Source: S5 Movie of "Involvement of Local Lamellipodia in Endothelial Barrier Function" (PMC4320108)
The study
The authors film cultured human umbilical vein endothelial cells (HUVEC) in confluent monolayers and compare the behaviour of the actin cytoskeleton and cell edges with measurements of how well the monolayer acts as a barrier. They use thrombin, known to weaken the barrier, and sphingosine-1-phosphate (S1P), known to strengthen it.

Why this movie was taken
It tests the two agents in sequence on the same cells. The cells express GFP-actin (shown in grey; brighter means more GFP-actin), which incorporates into actin fibres. Only some cells express it: the large areas with no signal are occupied by non-expressing cells. Single-panel widefield fluorescence time-lapse at 37°C. The printed clock runs from 0 to 70 min, with about 0.5 min between frames. The first 20 min are baseline; 1 U/ml thrombin is added at 20 min and 2 µM S1P at 40 min, without washing out the thrombin. Text labels at lower left mark the additions. Scale bar 20 µm.

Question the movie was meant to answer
Do the actin structures, cell edges and cell shapes change after thrombin, and again after S1P, and if so how, how soon and in which cells?

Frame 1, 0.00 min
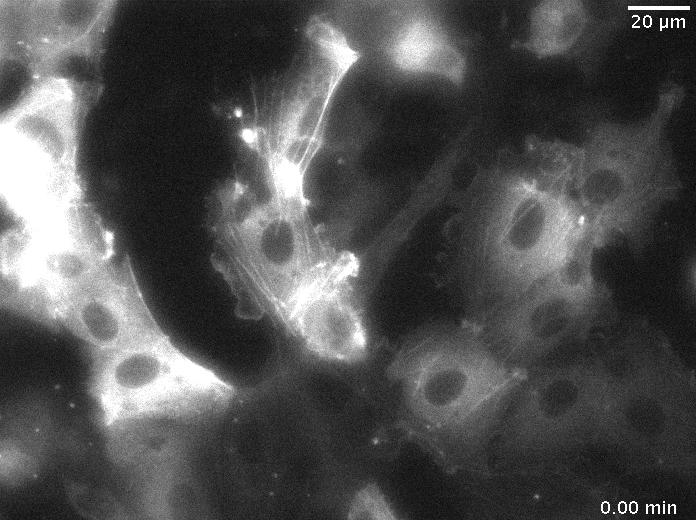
These endothelial cells form a monolayer whose barrier depends on how well neighbours overlap and adhere at their edges. Two actin systems pull on that contact: actomyosin bundles draw cells inward, while branched actin pushes out thin lamellipodia that can cover and reseal gaps. In other endothelial work, thrombin acts through PAR1 to raise RhoA and myosin activity. S1P is usually credited with Rac-driven protrusion through S1P1, but in HUVEC it also activates RhoA near cell borders, and early barrier strengthening did not need Rac1 (PMC4871357). This experiment asks which structures each agent changes, with S1P added while thrombin is still present.

At baseline the cells already use both systems. The central cell carries long parallel stress fibres beside its nucleus, yet spreads a thin, scalloped lamella with a brighter actin rim beyond them, probably a lamellipodium. The strongly expressing cell across the dark crescent has instead a smooth, concave border lined with actin, which suggests an edge under tension. The crescent is probably unlabelled neighbours, so it cannot be read as a gap. The cell above the central one has fibres converging on dense foci, so some cells are contracted or strained before any drug. Cells further away are more diffuse, with few fibres and small edge ruffles; GFP-actin levels differ between cells, so brightness alone does not rank their filament content. Whether any edge is advancing needs later frames.

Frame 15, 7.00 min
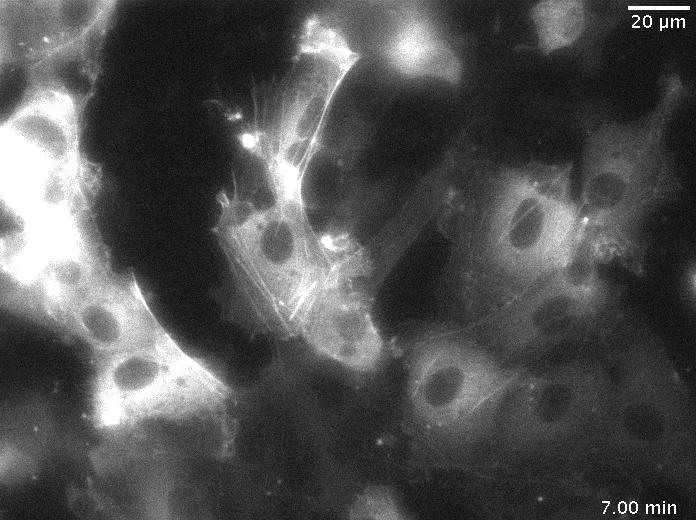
Without any drug, these cells keep remodelling their margins while their contractile bundles hold their shape. The central cell pushes out short-lived lamellipodia one after another along the same border. The first scalloped lobes shrink by about 2.5 min, and a broader sheet with an actin-rich rim spreads beyond the stress fibres by 3.5 to 4.5 min. By 7 min the rim has faded and only a thin, dim sheet remains. This supports the earlier reading of a lamellipodium and fits local bursts of branched actin assembly, probably Rac and Arp2/3 driven, that end within minutes.

On its other side, a large ruffle breaks up by 3.5 min and a separate small dense patch forms nearer the nucleus, while the stress fibres nearby persist. Across the crescent, the concave actin-lined border barely moves, as expected of a stable cable under tension, although that cell's lower corner sends out a faint new protrusion. Ruffles also come and go in the weaker-expressing group. There a large weak expresser withdraws the textured lamella that lay against its upper neighbour, and a dark slit opens between the two from about 3 to 4.5 min. Edges therefore cover and uncover space before any drug, and drug effects must be judged against this turnover.

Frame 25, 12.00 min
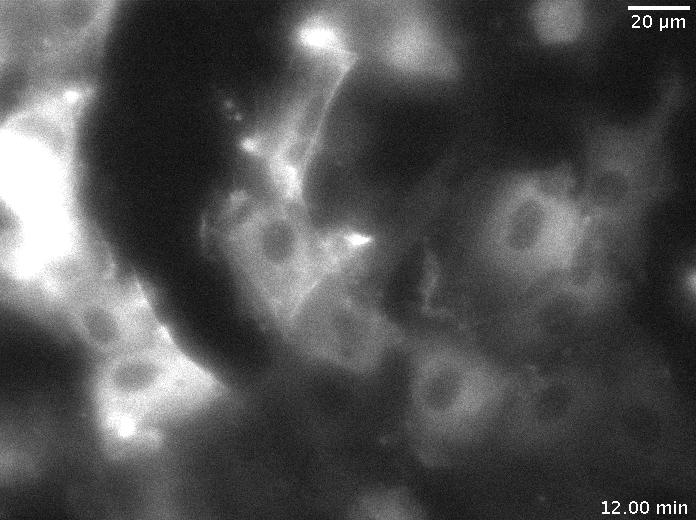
Without any drug, the cells move their protrusive activity to new stretches of edge while the contractile bundles stay in place. The central cell's thin sheet beyond its stress fibres stops spreading and narrows to a smoother margin. Its upper corner facing the crescent instead pushes out a lobed, actin-rimmed lamellipodium between about 9.5 and 11 min. This suggests that Rac and Arp2/3 activity is switched on locally rather than across the whole cell.

On its opposite side, the dense patch shrinks as a straight actin bundle becomes prominent by 8 min, then a ruffle reappears there. The large weak expresser forms a bright-rimmed lamellipodium toward the central cell from about 9 min, probably over or under non-expressing cells, while the slit beside its upper neighbour stays dark. The strong expresser's lower-corner protrusion fades while ruffles build at its far end. Its concave cable holds, but from about 8.5 min a small fringe of ruffles pushes out past the cable's upper end, so a bundle that looks taut does not block branched actin assembly beside it.

The apparent loss of stress fibres at 12 min is defocus, not disassembly.

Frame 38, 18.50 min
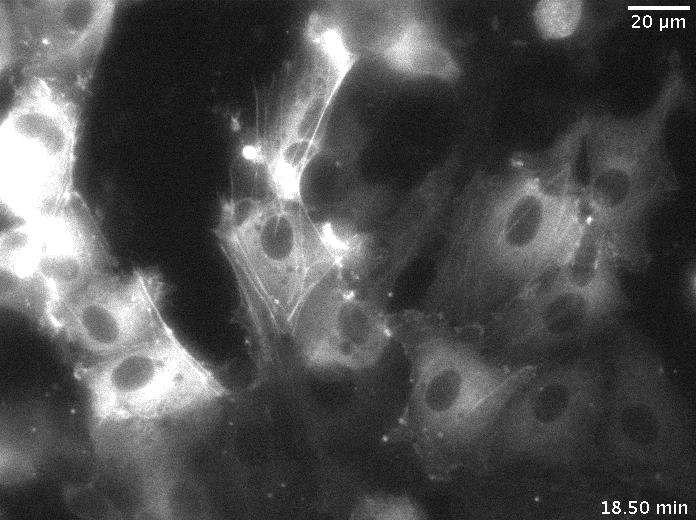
Still before thrombin, the cells cycle through protrusion and withdrawal while their contractile bundles last. The central cell's stress fibres are sharp again by 12.5 min, confirming that their loss at 12 min was only defocus. Its crescent-facing upper lamellipodium shrinks, while a small actin-rimmed one at the lower end of the same border pushes downward from about 15 to 17.5 min and has largely faded by 18.5 min. Its opposite ruffle grows dense until about 15 min, then falls back to a patch.

Across the crescent, the concave cable persists while ruffles keep forming beside it: a rimmed lobe swells past its middle at 12.5 to 13.5 min and withdraws within about a minute, and the fringe at its upper end spreads further by 17.5 min. The two nuclei, with a faint line between them, suggest that this "strong expresser" is two neighbours sharing the border.

The large weak expresser gives the clearest baseline example of edge cover. From 12.5 to 15 min a lobed, lacy ruffle grows from its upper margin across the dark slit beside its neighbour and hides it. As the ruffle withdraws by about 17.5 min, the slit shows again. An unlabelled cell could lie there, but the sequence is what local resealing and reopening would look like. The rimmed lamellipodium on its other side also subsides.

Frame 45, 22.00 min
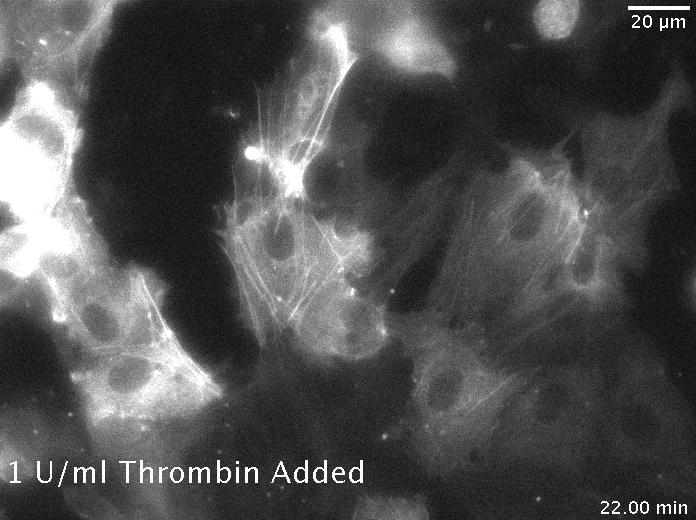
Within about a minute of thrombin, the cells shift from protruding to contracting. At 20.5 min their edges are still active, even slightly more than before: the central cell carries a small lobe on its crescent-facing border, ruffles rim several weak expressers, and transient actin bands cross two of the dimmest cells. By 21 min all of these have largely gone. The bright ruffle on the central cell's opposite side dims, leaving fibres and a diffuse lobe. Between 21.5 and 25 min edge turnover in the weak expressers falls to roughly a tenth of baseline.

Meanwhile, stress fibres become clearer in several cells. The large weak expresser fills with parallel bundles, and its upper margin draws into spikes, probably retraction fibres. The strong-expressing pair gains bundles behind the concave cable and along their shared border. This speed fits PAR1 signalling through RhoA/ROCK and calcium/MLCK; in HUVEC, RhoA sensors peak about 40 s after thrombin (PMC4857094) and Rac1 activity is lost early (PMC4254100). Blurred nuclei suggest a more basal focus, which may exaggerate the fibre gain.

Suppression is incomplete: a small ruffle remains beside the cable's upper end. Cell outlines have barely shrunk, so the edge response precedes any large shape change.

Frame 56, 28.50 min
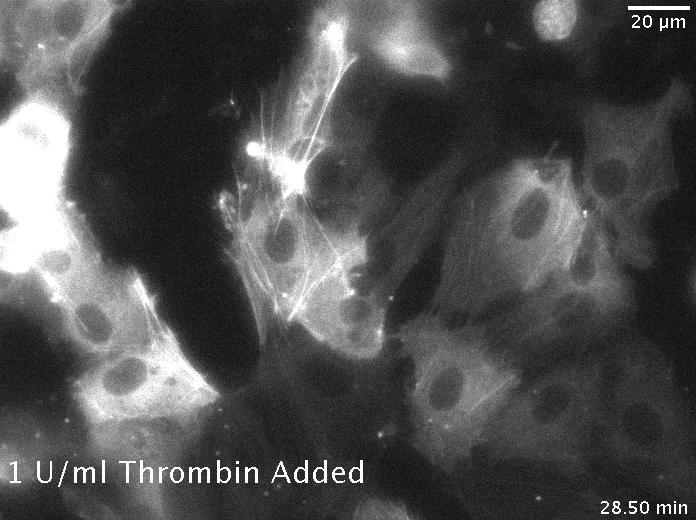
Thrombin now holds the cells in a contractile state, and modest shape changes follow the early loss of protrusion. Broad lamellipodia stay absent. The saturated strong expresser across the crescent draws in its upper end by about 5 µm and looks thicker, consistent with actomyosin pulling the periphery toward the cell body. The ruffle beside the concave cable, which had escaped suppression, shrinks away. The cable itself stops being one smooth arc: the bundle inside it strengthens, and by 28.5 min the edge has a small spiky step where the pair's shared border meets it, as if each cell now pulls on its own stretch. The lobe on the central cell's far side becomes more angular, and the rounded labelled cell just below it gains a straighter, cornered margin, as if pulled between adhesions. The large weak expresser loses upper spikes and squares off.

By 28 to 28.5 min, small actin-lined loops appear at the central cell's crescent-facing upper corner. They could be renewed local ruffling or blebs driven by contractile pressure; their persistence will help decide. Blurring at 24 and 26 to 27 min is defocus. Sharper nuclei at 28.5 min suggest a higher focus, so fainter fibres need not mean disassembly. With unlabelled neighbours, barrier gaps cannot be confirmed.

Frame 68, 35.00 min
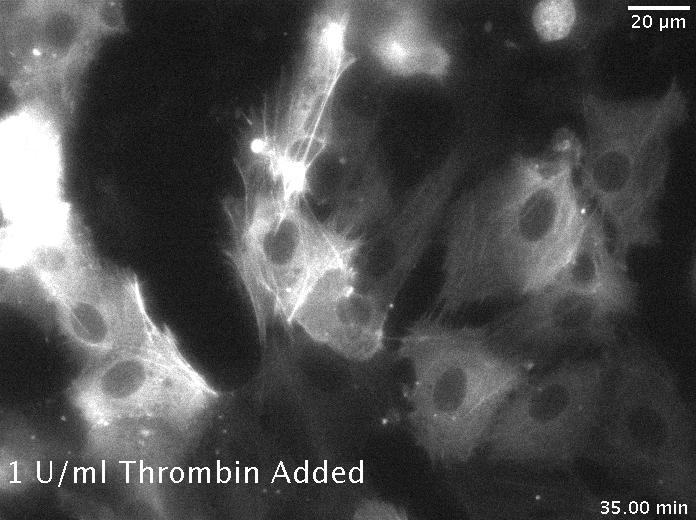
Thrombin's contractile state persists, but about 10 min after addition its block on protrusion begins to leak locally. The loops at the central cell's crescent-facing upper corner break up, spread as a small rimmed fan by about 31 min, then dim and largely retract by 34 to 35 min. That sequence favours a brief, branched-actin ruffle over a bleb. A small ruffle also comes and goes around 30 to 32.5 min on the cell beyond the saturated strong expresser. Rounded lobes grow at the large weak expresser's upper corner by 35 min; these could be ruffles or pressure-driven blebs.

Contraction still dominates and contacts begin to loosen. The large weak expresser's lower margin thins into strands, and a narrow dark opening, roughly 70 µm², forms between it and the cell below by 35 min; smaller slots bridged by strands also darken along its flank toward its upper neighbour. The saturated cell's crescent-facing side draws back by about 2 µm, the step in the concave cable sharpens as the upper cell's edge pulls in, and the central cell's far-side lobe narrows to a point with spikes, probably retraction fibres. Broad lamellipodia have not returned. The partial recovery of protrusion fits RhoA sensors in HUVEC, which return to baseline 10 to 15 min after thrombin (PMC4857094), so S1P's effect must be judged against it.

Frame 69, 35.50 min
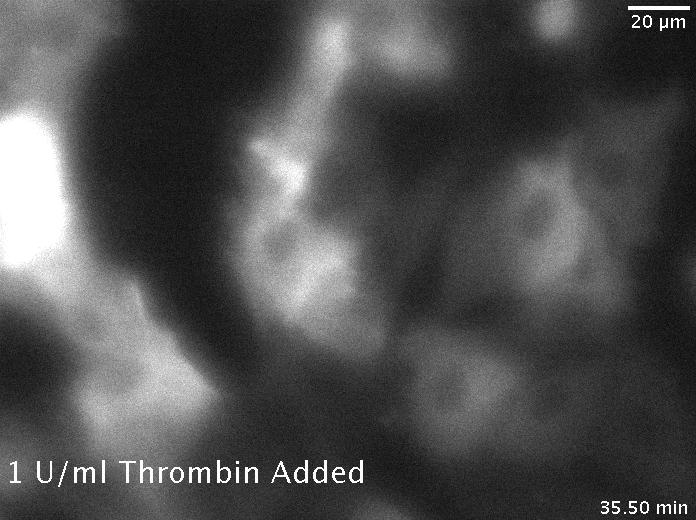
The cells show no resolvable change over this half minute and are presumably still in thrombin's contractile state. Stress fibres, the concave cable, nuclei and fine edge spikes blur together in every cell at once, including cells that do not touch. That pattern means lost focus, not actin disassembly, which would remove filaments but leave nuclear outlines sharp.

At coarse scale, the cells hold their positions. The concave border still runs along the same line, the dense actin focus above the central cell's nucleus remains the brightest part of that cell group, and the saturated strong expresser keeps its bulk. No cell has abruptly rounded up or detached, but shifts of a few micrometres would be hidden.

Whether the rounded lobes at the large weak expresser's upper corner are ruffles or blebs remains open, as does any further local recovery of protrusion before S1P. Both need sharp frames.

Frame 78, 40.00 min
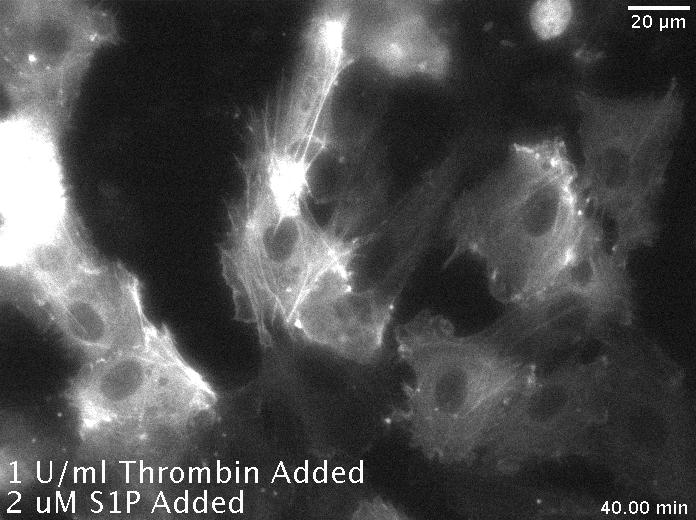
Thrombin's contraction now tears one cell away from its neighbour, just before the first signs of an S1P response. The small opening below the large weak expresser grows slowly to about 120 µm² at 37 min, then jumps to about 530 µm² by 38 min as the cell's fibre-filled lower lamella lets go and recoils, leaving a spike and a round dark space. So sudden a step, 17 to 18 min after thrombin, suggests stored tension breaking a last adhesion rather than steady withdrawal. It is the best candidate gap so far, although an unlabelled cell could still lie there. Slots crossed by strands also widen along the cell's other flank. Sharp stress fibres by 36.5 min confirm that the earlier blur was defocus.

At 39.5 min protrusion restarts in three labelled cells: the central cell low on its crescent-facing border, the large weak expresser at the edge of the new opening, and the lobed cell below it. At 40 min, when the S1P label appears, the central cell's sheet becomes a long scalloped rim and actin spots light up at edges of many cells, including between the strong-expressing pair. The onset half a minute before the label may mean S1P arrived slightly earlier than printed. In HUVEC, S1P raises Rac1 briefly and RhoA more lastingly (PMC4871357), so the driver is not shown; a slight focus shift may add to the brightness. Stress fibres persist, so contraction has not been switched off.

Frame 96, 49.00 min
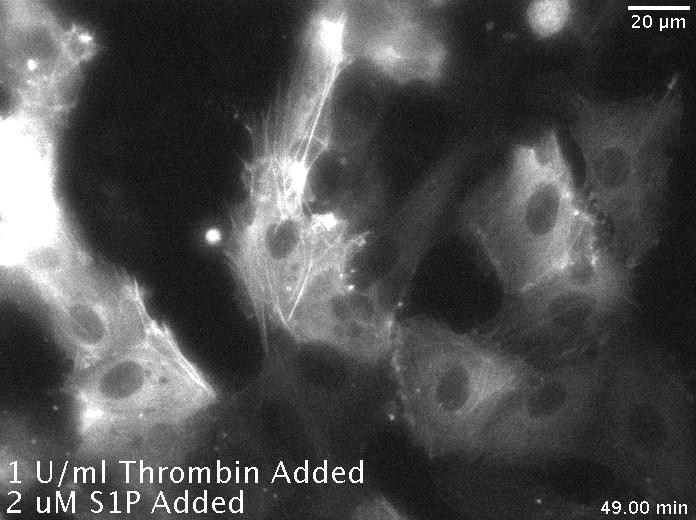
S1P sets off a brief, coordinated burst of actin assembly at cell edges, then the cells contract again. By 41.5 min, ruffles push out at the step in the concave cable and at its lower tip, actin patches light up along the strong-expressing pair's shared border, and ruffles thicken on the central cell and several weak expressers. This happens in cells that do not touch and while fibres are sharp, so it supports a real response rather than the focus shift. The burst also covers space: the dark opening below the large weak expresser shrinks from about 590 to 440 µm² by 42.5 min, and a lacy ruffle spreads over the slit beside its upper neighbour by 43 to 44 min. Most ruffling has faded by 45 min.

That cover is lost. The opening widens to about 650 µm² by 47.5 min, the upper slit reappears larger as the cell narrows, and the central cell's crescent-facing lamella withdraws to its outer fibres. The study's S1P-only film shows the same order without thrombin: a pulse within about 1.5 min, then cells that shrink markedly over the next 10 to 20 min. S1P's own RhoA activation, which is sustained in HUVEC (PMC4871357), could therefore explain the retraction, with or without remaining thrombin tension. Stress fibres and cable segments survive. By 48 to 49 min protrusion restarts locally: the central cell's far side forms a dense ruffle, and the lobed cell below smooths its margin and appears to meet the rounded cell.

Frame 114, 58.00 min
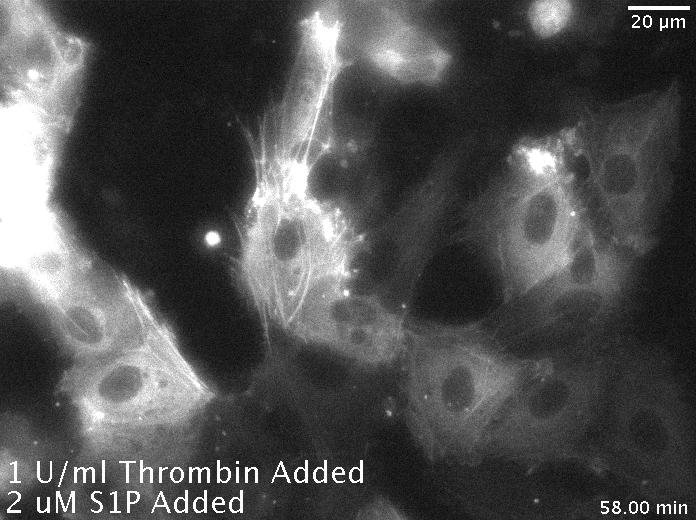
About 10 to 18 min after S1P, the cells regain strong protrusion, but one edge at a time, so the earlier quiet was a pause rather than the end of the response. The central cell's dense ruffle spreads along its far side by 52 min, clumps, then largely fades by 58 min to a spiky margin. The large weak expresser sends a thin rimmed sheet into the dark opening below it from 50 min, cutting its area from about 615 to 380 µm² by 52 min, then withdraws it so that the opening is back near 525 µm² at 58 min. Ruffles also cover the strand-crossed slots on its flank at 49 to 54 min, and a dense ruffle builds at its top from 54.5 min. This switching suggests that local branched actin assembly moves between edges.

The top ruffle matters most for the barrier: its lobes reach toward the neighbour across the dark slit, covering its upper part by about 56 min and leaving a small round opening. Real closure is uncertain with unlabelled cells present.

Tension persists but relaxes in places: small ruffles fill the step between the two cable segments, so the pair's edge runs straighter, while the central group's crescent-facing margin keeps long spikes, probably retraction fibres. Recovery from thrombin could also contribute, since Rac1 in HUVEC reactivates 30 to 60 min after thrombin without S1P (PMC4254100).

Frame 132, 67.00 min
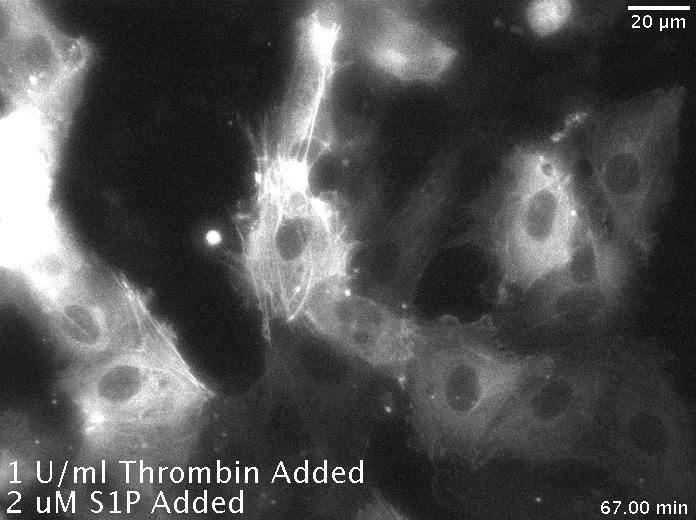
The cells become quieter, with protrusion restricted to a few edges, and some of it turns toward the dark oval that the large weak expresser borders. That cell's top ruffle collapses between 59.5 and 62.5 min, leaving an actin-edged round void inside the cell, possibly a macropinosome formed as the ruffle folded back. The upper part of the slit it had covered nevertheless stays covered, with an actin-rich remnant bridging toward the neighbour; the small round opening below the bridge and a dim strip along the flank persist. This is the longest-lasting cover so far.

The oval first rounds up to about 540 µm² by 62 min. From about 61 min a small protrusion starts at its edge below the large weak expresser, and by 65.5 to 67 min it is a rimmed lobe extending inward. The lobed cell below adds scalloped lamellipodia along its upper margin, and the oval shrinks to about 440 µm² by 67 min. Both fit local branched actin assembly at edges facing free space, but the oval remains largely open, and an unlabelled cell could occupy it.

The central cell keeps a dense ruffle at its corner with the cell above and puts out a small, brief lobe on its crescent-facing border around 60 to 65 min. Actin spots also gather where the lobed and rounded cells meet. Stress fibres, the cable and the central group's spikes persist, so protrusion continues without contraction being dismantled.

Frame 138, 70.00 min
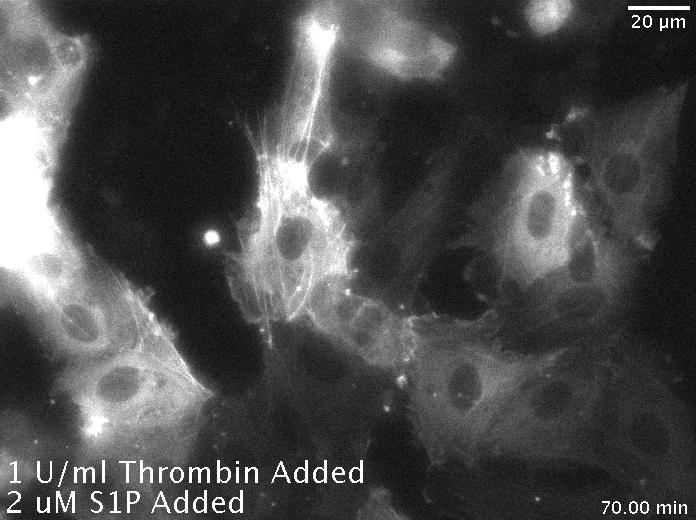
Thirty minutes after S1P, with thrombin still present, protrusion picks up again after the quieter spell, and the central cell rebuilds a lamellipodium on the crescent-facing border it had lost. Between about 69 and 70 min a thin, actin-rimmed sheet spreads there, advancing roughly 5 µm past the lower stress fibres, while long spikes remain higher up. The fibres stay intact behind it, so branched actin advances without contractile bundles being dismantled.

Around the dark oval, the large weak expresser's lower lobe widens inward and the lobed cell's upper rim stays extended, so the labelled edges narrow the oval by about a third, to roughly 300 µm², without closing it. In the last half minute actin patches also brighten beside the cable and along the large weak expresser's top and slit-facing side, where the round void is lost among them; focus changes at the same moment, so this late brightening is less certain than the advancing edges.

Overall, thrombin quickly suppressed protrusion and later let a gap-like space open, and S1P was followed by an early pulse, retraction, and then wandering protrusion. In the study's thrombin-only film a gap opens about 20 min after thrombin and lamellipodia seal it within about 10 min, so natural recovery may contribute here, and unlabelled cells prevent confirming barrier closure.

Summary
These endothelial cells balance contractile actin bundles, which pull edges inward, against short-lived branched-actin protrusions, which extend them. During baseline (0–20 min), ruffles and lamellipodia formed and withdrew within minutes at shifting sites, even covering and uncovering a slit between two cells, while stress fibres and the concave cable lasted. After thrombin, edges stayed active at 20.5 min, but by 21 min most protrusions were lost and bundles became clearer, as expected from RhoA-driven myosin activity. Modest retraction followed, and the cable kinked into two segments. Small protrusions leaked back by 28–31 min. From about 34 min an opening formed below the large weak expresser, then jumped from about 120 to 530 µm² between 37 and 38 min. Around S1P addition (39.5–41.5 min), edge actin surged in many separate cells and the opening shrank to about 440 µm², but ruffling faded by 45 min and the opening reached about 650 µm² at 47.5 min. Protrusion returned at 49–58 min, moving between edges, quietened at 58–68 min, and picked up again by 70 min. Bundles persisted, and the oval opening narrowed to about 300 µm² without closing.

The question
The movie answers partly. Thrombin's early effect is clearest: edge turnover fell within about a minute in most labelled cells (to roughly a tenth of baseline in the weak expressers), with one ruffle beside the cable lasting longer. Fibres look stronger, though focus shifted. Shape changes came later and differed between cells (25–38.5 min), the largest being the sudden opening 17–18 min after thrombin. S1P was followed within about 1.5 min by near-synchronous ruffling, then retraction, then renewed local protrusion, without loss of stress fibres or uniform respreading. The pulse can be attributed to S1P fairly confidently: it appears in cells that do not touch, and the study's S1P-only film shows the same pulse and later retraction. Its onset at 39.5 min, half a minute before the label, may reflect label timing. The later protrusion is harder to attribute, since protrusion was already leaking back and, in the thrombin-only film, lamellipodia seal a gap without S1P. Unlabelled cells prevent judging gaps.

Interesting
1. The S1P-phase response has stages: a brief, near-synchronous pulse that partly covers the opening, retraction that reopens it, then protrusion that wanders between edges. Transient Rac1 and more sustained RhoA activity, as measured in HUVEC after S1P (PMC4871357), might explain the first two, and recovery from thrombin, when Rac1 reactivates (PMC4254100), the third. I am fairly sure of the pattern, but not of the cause. Rac and RhoA biosensors, with S1P1 blockade and matched thrombin-only and vehicle controls, would test it.

2. The opening below the large weak expresser forms in about a minute, long after RhoA sensors in HUVEC have returned to baseline (10–15 min after thrombin, PMC4857094), and it widens again after the S1P pulse. Stored tension may break a weakened adhesion, and S1P may then add Rho signalling. The areas are clear, but this is one cell. ROCK and S1P2/3 inhibitors, with traction force measurements, would separate these.

3. Actin bundles along the strong-expressing pair's edge survive both agents, although the single cable kinks under thrombin and its step fills in after S1P, and ruffles form beside it from about 8.5 min onward, again at 41.5 and 70 min. Tension and branched assembly may be controlled separately within micrometres. I am fairly sure they coexist, but not that the bundle bears tension. Laser cutting it while imaging myosin and Arp2/3, with VE-cadherin and a membrane dye marking all cells, would test this.

